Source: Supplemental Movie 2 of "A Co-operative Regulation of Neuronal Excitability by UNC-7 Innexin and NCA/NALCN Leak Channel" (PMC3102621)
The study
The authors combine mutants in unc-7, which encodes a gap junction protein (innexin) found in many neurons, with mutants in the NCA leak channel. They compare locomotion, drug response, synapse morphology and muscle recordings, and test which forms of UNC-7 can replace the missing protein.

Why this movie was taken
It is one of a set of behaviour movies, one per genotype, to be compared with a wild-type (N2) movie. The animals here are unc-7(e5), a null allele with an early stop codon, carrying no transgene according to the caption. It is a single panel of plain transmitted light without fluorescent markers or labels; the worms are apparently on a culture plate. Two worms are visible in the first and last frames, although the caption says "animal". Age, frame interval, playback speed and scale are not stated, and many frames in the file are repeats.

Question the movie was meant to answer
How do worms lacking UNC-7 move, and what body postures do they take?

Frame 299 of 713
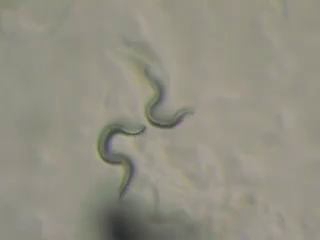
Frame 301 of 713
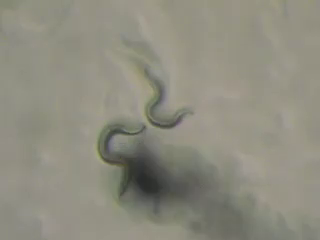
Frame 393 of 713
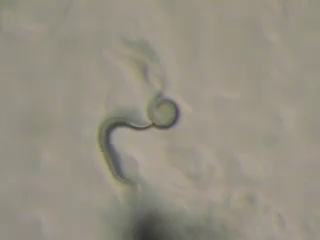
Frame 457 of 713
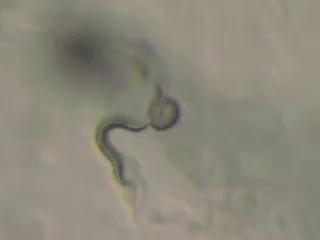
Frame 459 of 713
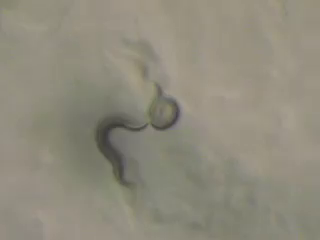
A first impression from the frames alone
Travel direction switches repeatedly while a deep one-sided bend persists: in, out, in and out of the same coil. Seen: the worm slides into a closed coil (306-367), slips partly out along its old track to a teardrop (448-511), slides back until the ring widens and its mouth narrows (529-605), then slides out to a U (651-697). The deep bend stays on the same side and in nearly the same place on the plate. Known: wild-type worms can coil briefly in an omega turn but normally leave it with alternating bends; unc-7 mutants are kinkers with short runs. Inference: command output (forward or backward) may be separable from a sustained dorsal or ventral bias that does not reset when direction changes. A groove in the agar could also guide the body and preserve the curve without any neural bias. The background does not describe shuttling in a coil.

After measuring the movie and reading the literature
Mutant worm shuttles in and out of coil
In one movie, one of two worms lacking the UNC-7 protein moved in, out, in and out along one curved track with its mid-body bent the same way throughout, but its head end did change bending direction, so retracing of its own trail is enough to explain it.

What could not be tested comes first: the first reader's neural interpretation needs muscle calcium, a groove-free surface and measured wild-type reversals, and none of these exists here. There is one sequence, in 1 of 2 unc-7(e5) worms, in one movie.

In that worm the shuttle is real. Along its visible track the trailing tip moved inward from about 15 to 44 px between frames 330 and 427, out to about 17 px by 515, in again by about 545, and out after 670 (read by eye). Two automatic trackers give the same order of directions, but disagree on the size of the second inward slide, 33 to 45 px. The first slides are about a quarter of the body length. The lower rim of the loop stayed at one place on the plate, and the plate did not drift in clear frames.

The persistent one-sided bend holds only for mid-body: the 50-75% segment turned the same way, by 91 to 125 degrees, in 9 of 9 hand-traced postures. The leading quarter turned the opposite way in 6 of 9, and with the coil only at 321, 335 and, weakly, 671. The head end therefore does change side between bouts, which speaks against a bias along the whole front of the body that never resets.

A bend that stands still on the plate while the body slides both ways is expected of ordinary crawling: the body follows the head, and reversing worms often retrace their track (PMC3391229). unc-7 mutants are known to make short runs that end in kinks (PMC2694797). My reading, an inference, is an uncompleted loop turn followed by short runs along one trail. Some measurements fit it less well. The bend peak stays near mid-body in 7 of 9 postures, as a body-fixed bias would also give, though most of these postures are in the slid-out state. The loop also widens sideways from 12.5 to 18 px, which strict retracing does not predict.

Outside triggers remain possible: the neighbour pressed against or under the coil just before the first exit, and was prodded just before the re-entry. These are coincidences, not shown causes.

Coil shuttling appeared in 0 of 5 other movies, including two unrescued unc-7 lines. The source paper reports kinks and jerky movement and shows one posture snapshot. What is left as new is one example of repeated movement within one loop; I rate it low.

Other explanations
1. Sustained one-sided neural bias that does not reset with direction (about 12%). For: mid-body sign constant in 9 of 9 postures, bend peak near mid-body in 7 of 9. Against: head quarter opposite in 6 of 9; a retraced track gives the same mid-body sign. The deciding test, dorsal and ventral muscle calcium, cannot be run on this movie.
2. Groove or surface film holding the coil (about 25% as a contributor; overlaps the best explanation). For: visible grooves, fixed lower rim. Against: loop widens from 12.5 to 18 px. Fresh agar or liquid is needed to test it.
3. Switches triggered from outside (about 35% for at least one). For: the neighbour's nose is against or under the coil at about 405-430, just before the exit at 427-435; re-entry at about 521-525 follows a prod of the neighbour; the last exit at about 651-665 comes as the neighbour changes posture. Against: three coincidences in one movie, timing blurred by the codec.
4. Uncompleted omega or loop turn (overlaps the best explanation): coils are a head-curvature pulse added to the body wave in wild type (PMC5030097).
5. Drift or repeated frames: rejected.

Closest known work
Nearest: PMC2694797 (passages opened). unc-7 mutants usually cannot go more than one body length forward before a severe kink; backward starts smooth, then kinks and stops. Same: short runs, deep bends. Left as new: repeated in-and-out movement within one loop, in one worm.
PMC3391229 (passages opened): no-slip crawling, body follows head, retracing on reversal, loop turns. Same: kinematics. Differs: not about unc-7; no repeated shuttle in the passages read.
PMC5030097 (passages opened): coil as body wave plus head-curvature pulse. Same: direction and coil curvature as separable components. Differs: completed escape and foraging turns.
PMC3102621 (source): kinks and jerky movement only.
PMC5780044 (title and opening only, not opened): forward and backward oscillators, background.

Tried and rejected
Drift registration (none in clear frames). Repeated-frame check on kept frames (no identical neighbours; refresh about every 24 frames). Two automatic tail-edge trackers (directions agree, sizes do not at 525-650; the 0.80 threshold also gave a false 48 px at 473). Angular kymograph (fixed lower rim, sideways widening). Motion-energy traces (dominated by pick and refresh). Automatic midlines in the closed coil not attempted because the body overlaps. Three searches for an unc-7 forward/backward imbalance paper and one for curvature preserved across direction switches gave nothing closer than the papers named.

